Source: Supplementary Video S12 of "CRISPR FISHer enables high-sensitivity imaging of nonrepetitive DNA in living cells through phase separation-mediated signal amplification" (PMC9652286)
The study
The authors build a labelling system called CRISPR FISHer, in which nuclease-dead Cas9 (dCas9) and a guide RNA carrying two PP7 aptamers recruit a trimer-forming fluorescent protein (foldon-GFP-PCP) to a chosen DNA sequence. They test it on chromosomal genes, extrachromosomal circular DNAs and invading viral DNA in human cell lines.

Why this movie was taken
It is part of the test on invading DNA. Human U2OS cells were nucleofected with dCas9, foldon-GFP-PCP and a guide RNA against the TBG sequence carried by an adeno-associated virus (AAV), then infected with AAV 12 h later; imaging began 12-24 h after infection. Green is foldon-GFP-PCP, intended to mark double-stranded AAV DNA. Left: 3D rendering of the GFP signal in a box, labelled AAV-TBG. Right: 3D plot of spot tracks made in Imaris, with colour bars labelled Distance from Origin and Time; scale bar 3 µm. No clock is printed; the frame interval and total duration are not stated for this movie (related trajectories in the paper cover 5 min).

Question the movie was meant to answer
How do the labelled AAV DNA spots behave over time in the nucleus of a living cell?

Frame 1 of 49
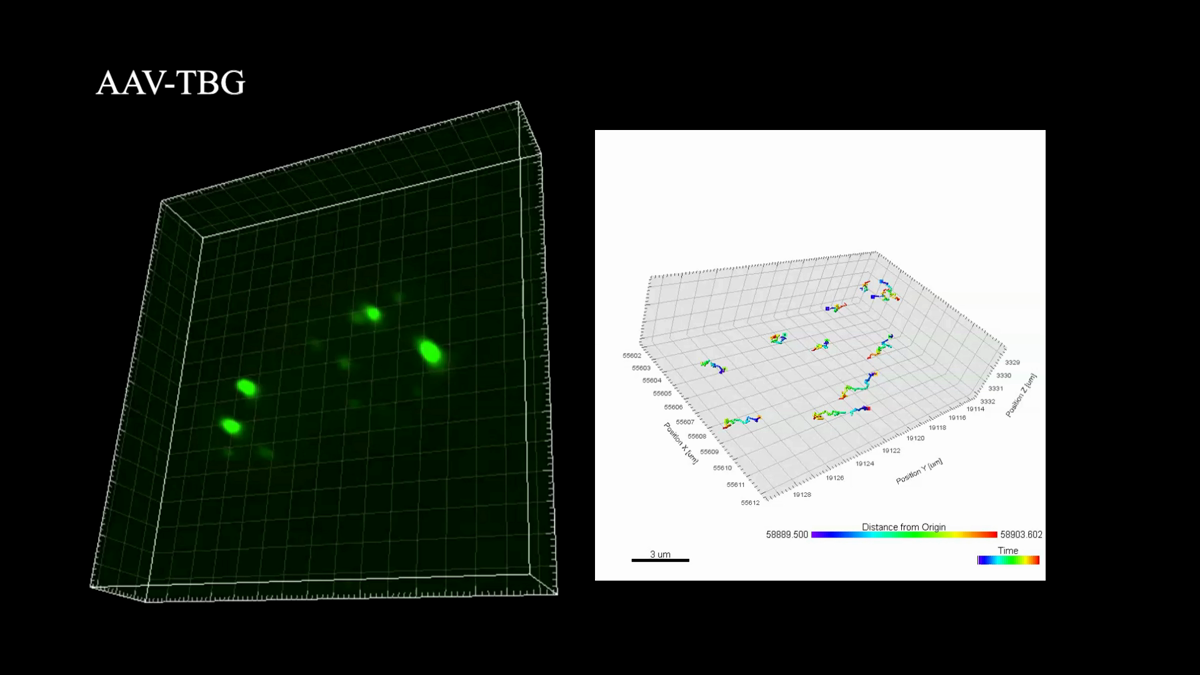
A human U2OS nucleus carries invading AAV genomes, which the CRISPR label reports as a few discrete foci. AAV brings in single-stranded DNA; from other work, the genome gains its second strand in the nucleus and persists mostly as episomes, many of them circles or concatemers (PMC8865469), and in cultured neurons nuclear concatemers began to rise 12 to 24 h after infection (PMC12807873). dCas9 with its guide RNA should bind the TBG sequence only once the DNA is double-stranded. The guide's PP7 hairpins then recruit foldon-GFP-PCP, whose trimers can capture further guide–dCas9 complexes, building a focus bright enough to see over the unbound pool. The experiment asks how freely these genomes move.

At this moment the nucleus holds four strong GFP foci and several much fainter ones, scattered singly, with two of the strong ones near each other and a faint one touching a third. The strong foci probably hold several genomes, a concatemer or more assembled label; the faint ones could be single copies, young assemblies or non-specific probe clusters, and brightness alone cannot separate these. Their oval shape is probably optical blur along the depth axis. The track plot is already drawn in full although its time cursor stands at the start, so it shows paths still to be taken: about ten winding ones, some compact and several elongated, spanning roughly one to three and a half micrometres from start to end. That is well short of crossing the nucleus, but the elongated paths are more than jitter about a point.

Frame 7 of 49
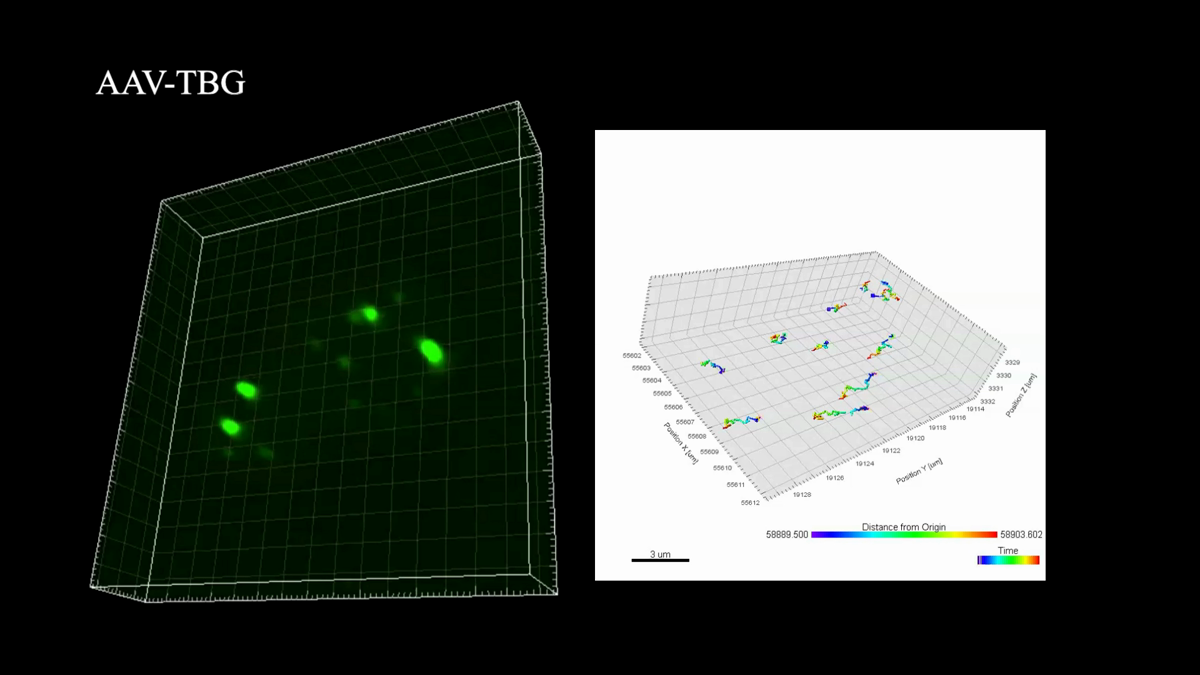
The AAV genomes are jostling in place, as DNA does when it is held loosely in crowded nuclear space. Two strong foci take small steps, between about a tenth and a sixth of a focus length: one of the close pair shifts slightly toward its partner, narrowing their spacing by about 3%, and the focus with a faint neighbour edges toward the neighbour's side. The neighbour shifts the same way, so the two do not clearly come closer. The other two strong foci and the separate faint ones barely move. Because these steps differ in direction and size, drift of the whole nucleus cannot explain them all, though they are near the limit of what can be resolved. Thermal motion, limited by surrounding chromatin or by tethering to it, is the likely cause, but so short a stretch cannot show confinement.

No focus appears, disappears, splits or fuses, and brightness holds steady, so the dCas9–guide–foldon-GFP-PCP assemblies seem stable over this interval. The slight approach within the close pair is too small to suggest attraction between genomes.

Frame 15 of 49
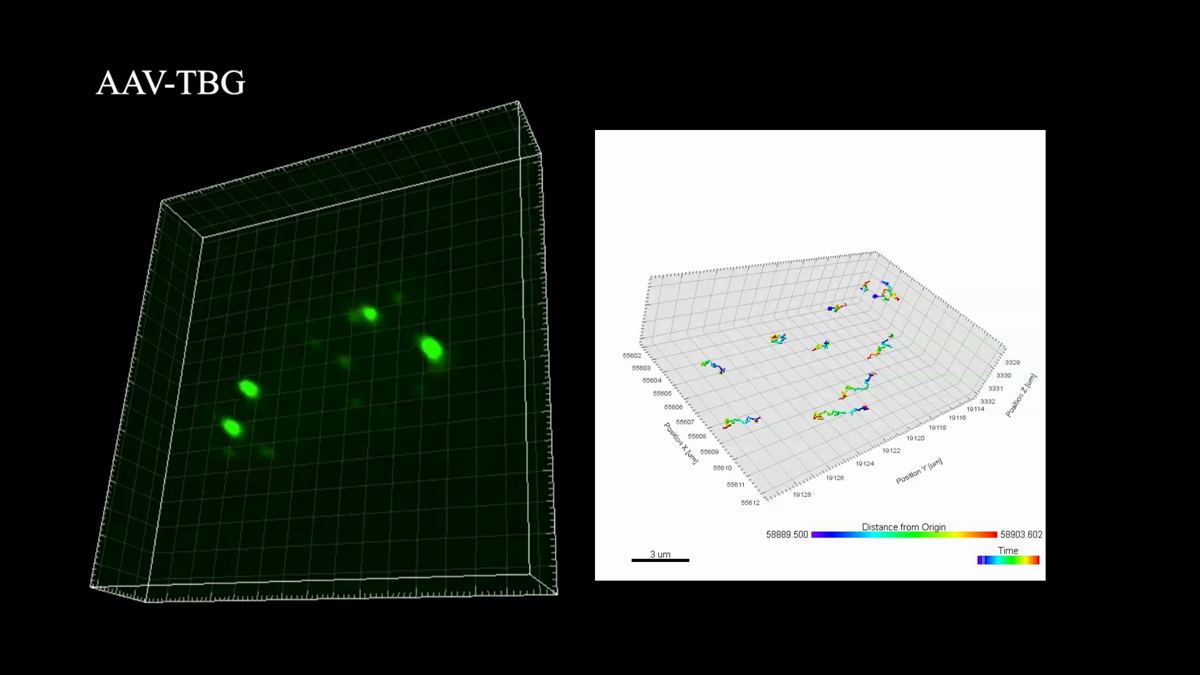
The AAV genomes keep taking small, local steps, and the close pair now moves apart slightly. Its two foci shift sideways in the same direction while their spacing widens by about 5%, the opposite of the slight approach seen earlier, which suggests random jostling rather than attraction. The shared part of their shift could come from chromatin or nucleoplasm moving around both, but one step cannot show that they are linked. The largest focus moves in another direction, by roughly a tenth of its length, and one faint focus between the groups also shifts, while the focus with the faint neighbour stays almost still. Simple drift of the whole nucleus therefore does not account for all the movement.

All of this occurs in one update after held, unchanged frames, so it is not a biological pause followed by a hop. The foci neither merge nor disappear, and their brightness barely changes, so the probe assemblies probably remain intact as the genomes move.

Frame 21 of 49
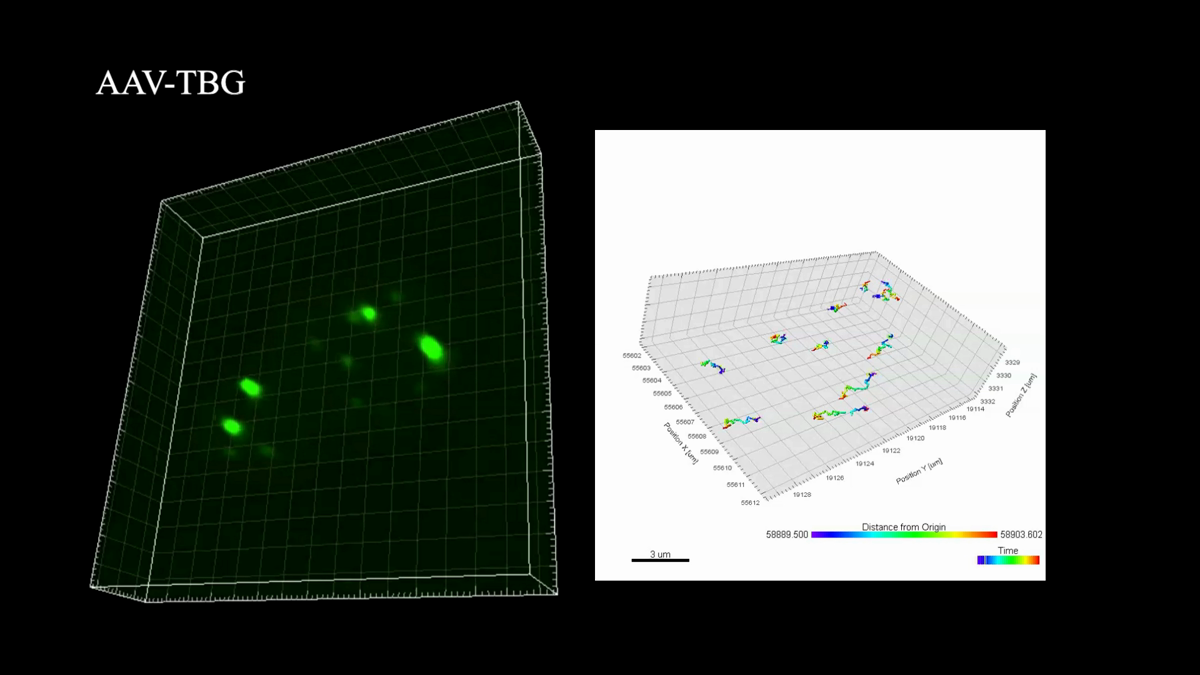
The AAV genomes go on making small, independent steps, and the close pair now gives less reason to think its two foci are linked. One of them shifts sideways by about a tenth of its length while its partner stays at nearly the same sideways position, so their spacing widens very slightly, by about 2%. The sideways movement they shared earlier was therefore probably chance or a brief push from surrounding chromatin, not a stable connection.

The faint focus between the strong groups moves about as far as any, whereas the focus with the faint neighbour edges the opposite way and the largest hardly moves. Opposed steps again argue against whole-nucleus drift. A faint focus might move more because it carries less DNA and label, but its centre is also harder to locate, so this remains a guess. Every focus persists at similar brightness, as expected if the label stays bound. The movement comes in one update and then holds, so no speed can be read from it.

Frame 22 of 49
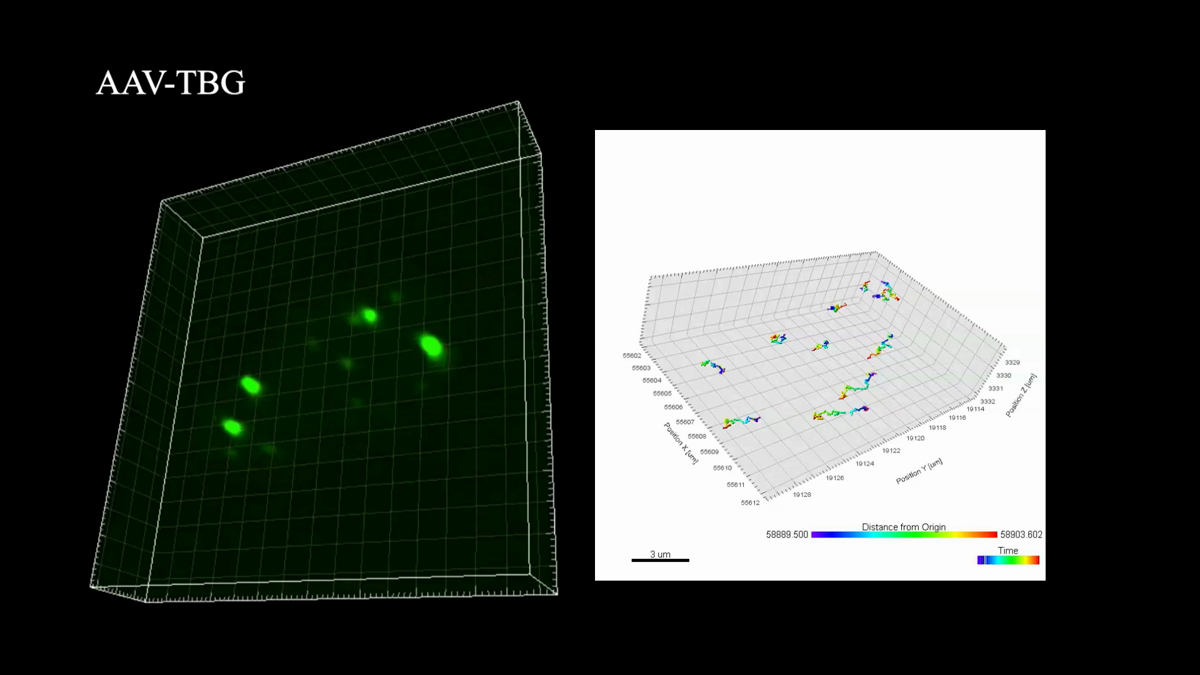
The AAV genomes take another set of small steps in different directions, and the close pair spreads further. One member moves away by nearly a tenth of its length while its partner shifts about half as far, widening their spacing by roughly 6%. This is the third observed widening, which weakens the idea of a rigid link. It does not require active separation, since two independently wandering molecules can drift apart by chance.

The largest focus, on the other side of the group, steps in much the same direction as the pair member that moved most, by about 7% of its length. The focus with the faint neighbour goes roughly the opposite way by about a seventh of its length, so a shift of the whole nucleus cannot carry them all, although a turn or deformation could contribute. The neighbour moves with its focus. They may share a chromatin pocket or be joined DNA, but overlapping signals and a single step cannot decide this. The largest focus also looks a little shorter, though its measured length has varied by about as much before, so turning or a change of depth is only a guess. Among the faint foci, some shift in different directions while others hardly move, consistent with different local constraints, although their centres are hard to place. No focus clearly merges or disappears.

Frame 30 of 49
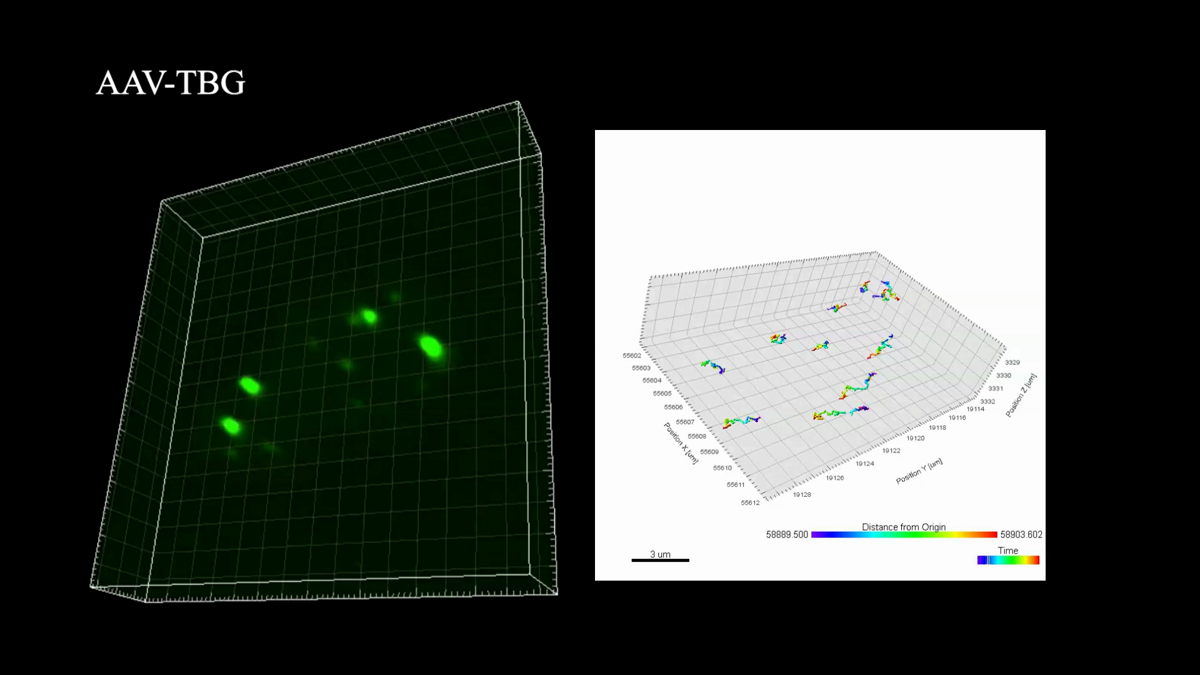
The AAV genomes make another small set of uncoordinated steps, and the close pair stops spreading. One member shifts by roughly a tenth of its length, partly toward its partner, which moves less, so their spacing narrows by about 2%. After the earlier widenings, this small reversal is what random wandering would give, and it weakens any idea that the two are being steadily driven apart, though the change is near the limit of measurement.

The largest focus and the faint one between the groups edge slightly the other way, while the focus with the faint neighbour hardly moves. The largest focus also looks a little longer again, so its earlier shortening was probably a passing change in orientation or depth rather than lasting compaction or loss of DNA. All the foci persist at similar brightness with no merging or splitting, so the label probably stays bound while chromatin and crowding keep each genome's movement local.

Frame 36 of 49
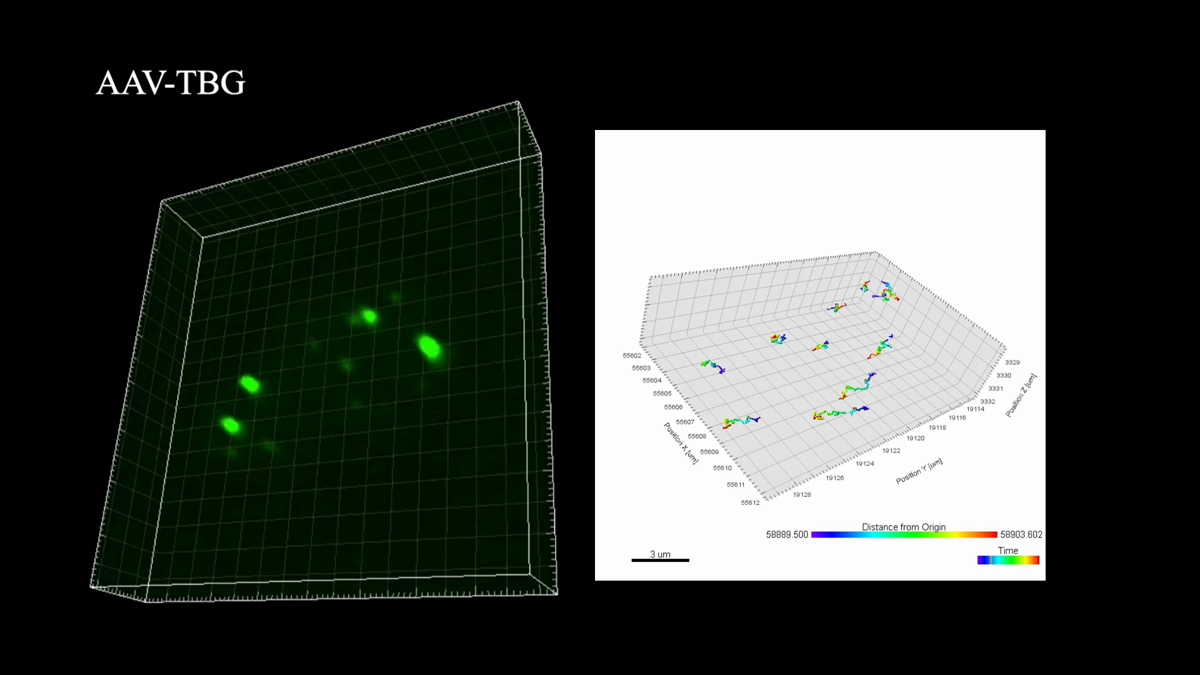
The AAV genomes move very little over this interval, as expected of DNA held in small pockets of crowded nucleus, where random steps are sometimes too small to see. The largest focus edges sideways by about 5% of its length, and its long axis looks slightly steeper. A cluster of several genomes or a concatemer turning in place could do this, but so could a small depth change or blur. In the close pair, one focus shifts by about 7% of its length away from its partner, which hardly moves, so their spacing widens again by about 2%. That undoes the slight narrowing just before it. Such back-and-forth is what unlinked, random wandering gives, and it supports neither attraction nor steady separation, though it is near the limit of measurement.

The focus with the faint neighbour stays put, as does the neighbour, which fits a shared pocket or linked DNA but does not test either idea. All the fainter foci also persist. With no focus lost, fused or clearly dimmed, the dCas9–guide–foldon-GFP-PCP assemblies probably remain bound.

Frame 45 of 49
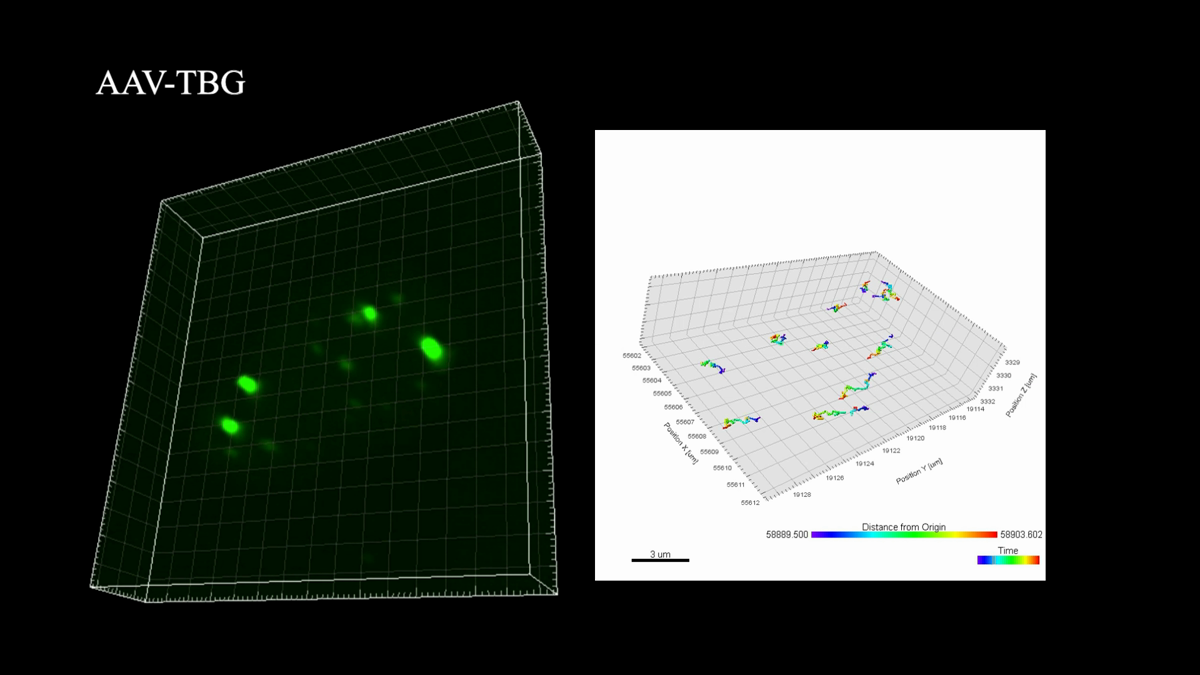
The AAV genomes keep making small local moves, and the focus with the faint neighbour now takes the longest relative step of the strong ones, about a sixth of its length. The neighbour follows part of the way. This fits a loose link or a shared pocket better than complete independence, although their overlapping signals blur the comparison. The largest focus steps outward by nearly a tenth of its length. Across the nucleus, one of the close pair edges the opposite way by a similar amount and its partner by less, so the pair's spacing hardly changes. Overall the foci spread by only about half a per cent, too little to mean expansion. One faint focus near the middle shifts more than the strong ones, while another beside it moves little; the picture is redrawn more sharply here, so a faint focus may show several small moves at once.

Opposed steps rule out simple drift, but nuclear rotation or slight deformation could also move opposite sides differently. The finished tracks strengthen that possibility: several elongated ones run the same way along one side, while those on the far side mostly run the opposite way and a few near the middle stay compact. Part of the motion may therefore be shared. Every focus persists without merging or splitting, as expected if the label stays bound.

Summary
An AAV genome becomes visible here once it is double-stranded, because dCas9 and its guide can then bind the TBG sequence, and the guide's PP7 hairpins recruit foldon-GFP-PCP trimers into a focus. The nucleus begins (frame 1) with four strong foci and several faint ones, and keeps them through frame 45. The foci jostle locally. By frame 15 they have taken small steps in different directions. By frame 22 the close pair has spread by nearly a tenth of its starting spacing; it narrows slightly at frame 30 and is again about that wide by frames 36 and 45. The largest focus moves off until frame 22, then partly returns by frame 45. The focus with a faint neighbour returns along one direction but keeps its sideways offset. No merging, splitting or loss is visible, so the label probably stays bound. Thermal motion restrained by chromatin, crowding or tethering is the likely cause, perhaps with some movement of the nucleus itself. No frame interval is given, so these steps cannot be turned into speeds.

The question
The labelled AAV spots persist and move locally, without crossing the nucleus or fusing. The movie answers the question partly. The track plot shows winding paths spanning roughly one to three and a half micrometres, some compact and some elongated. Its time cursor advances only through the first quarter of the bar, so most of each path lies beyond what is played. Over this playback the plot's markers advance about four times farther, relative to their spacing, than the rendered foci do. The two panels may therefore not cover the same interval or the same cell. The partial returns between frames 22 and 45 hint at confinement, but the elongated tracks argue against tight confinement over the longer recording. Without a clock, correction for nuclear motion or a displacement analysis, confined diffusion cannot be established. Nor is there a no-virus control here to show that every faint spot is AAV DNA.

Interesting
First, the foci differ greatly in brightness, and strong and faint ones keep their standing throughout. Strong foci may hold several genomes or concatemers, which in cultured neurons begin to rise in the nucleus 12 to 24 h after infection (PMC12807873), and faint ones single copies or probe clusters. The difference is clear; its cause is uncertain. Counting genomes by DNA FISH in the same cells, varying the viral dose and imaging uninfected cells would test it.

Second, elongated tracks on one side of the plot run one way, while those on the far side mostly run the opposite way and a few near the middle stay compact. A slow turn of the nucleus could produce part of this, as could deformation or regional chromatin flow. I have moderate confidence in the pattern and low confidence in the cause. Other work on nuclear particles removes translocation, rotation and deformation before classing their motion (PMC535927). Tracking a chromosomal locus and the nuclear envelope alongside AAV, then subtracting their motion, would separate these.

Third, one strong focus keeps a faint neighbour touching it throughout, and the neighbour follows at least part of its larger steps, at frames 7, 22 and 45. They could be joined DNA or genomes sharing a compartment, but their signals overlap, so confidence is low to moderate. Longer, faster tracking could measure whether their steps correlate, and two AAVs with different target sequences could show whether separate genomes gather together.

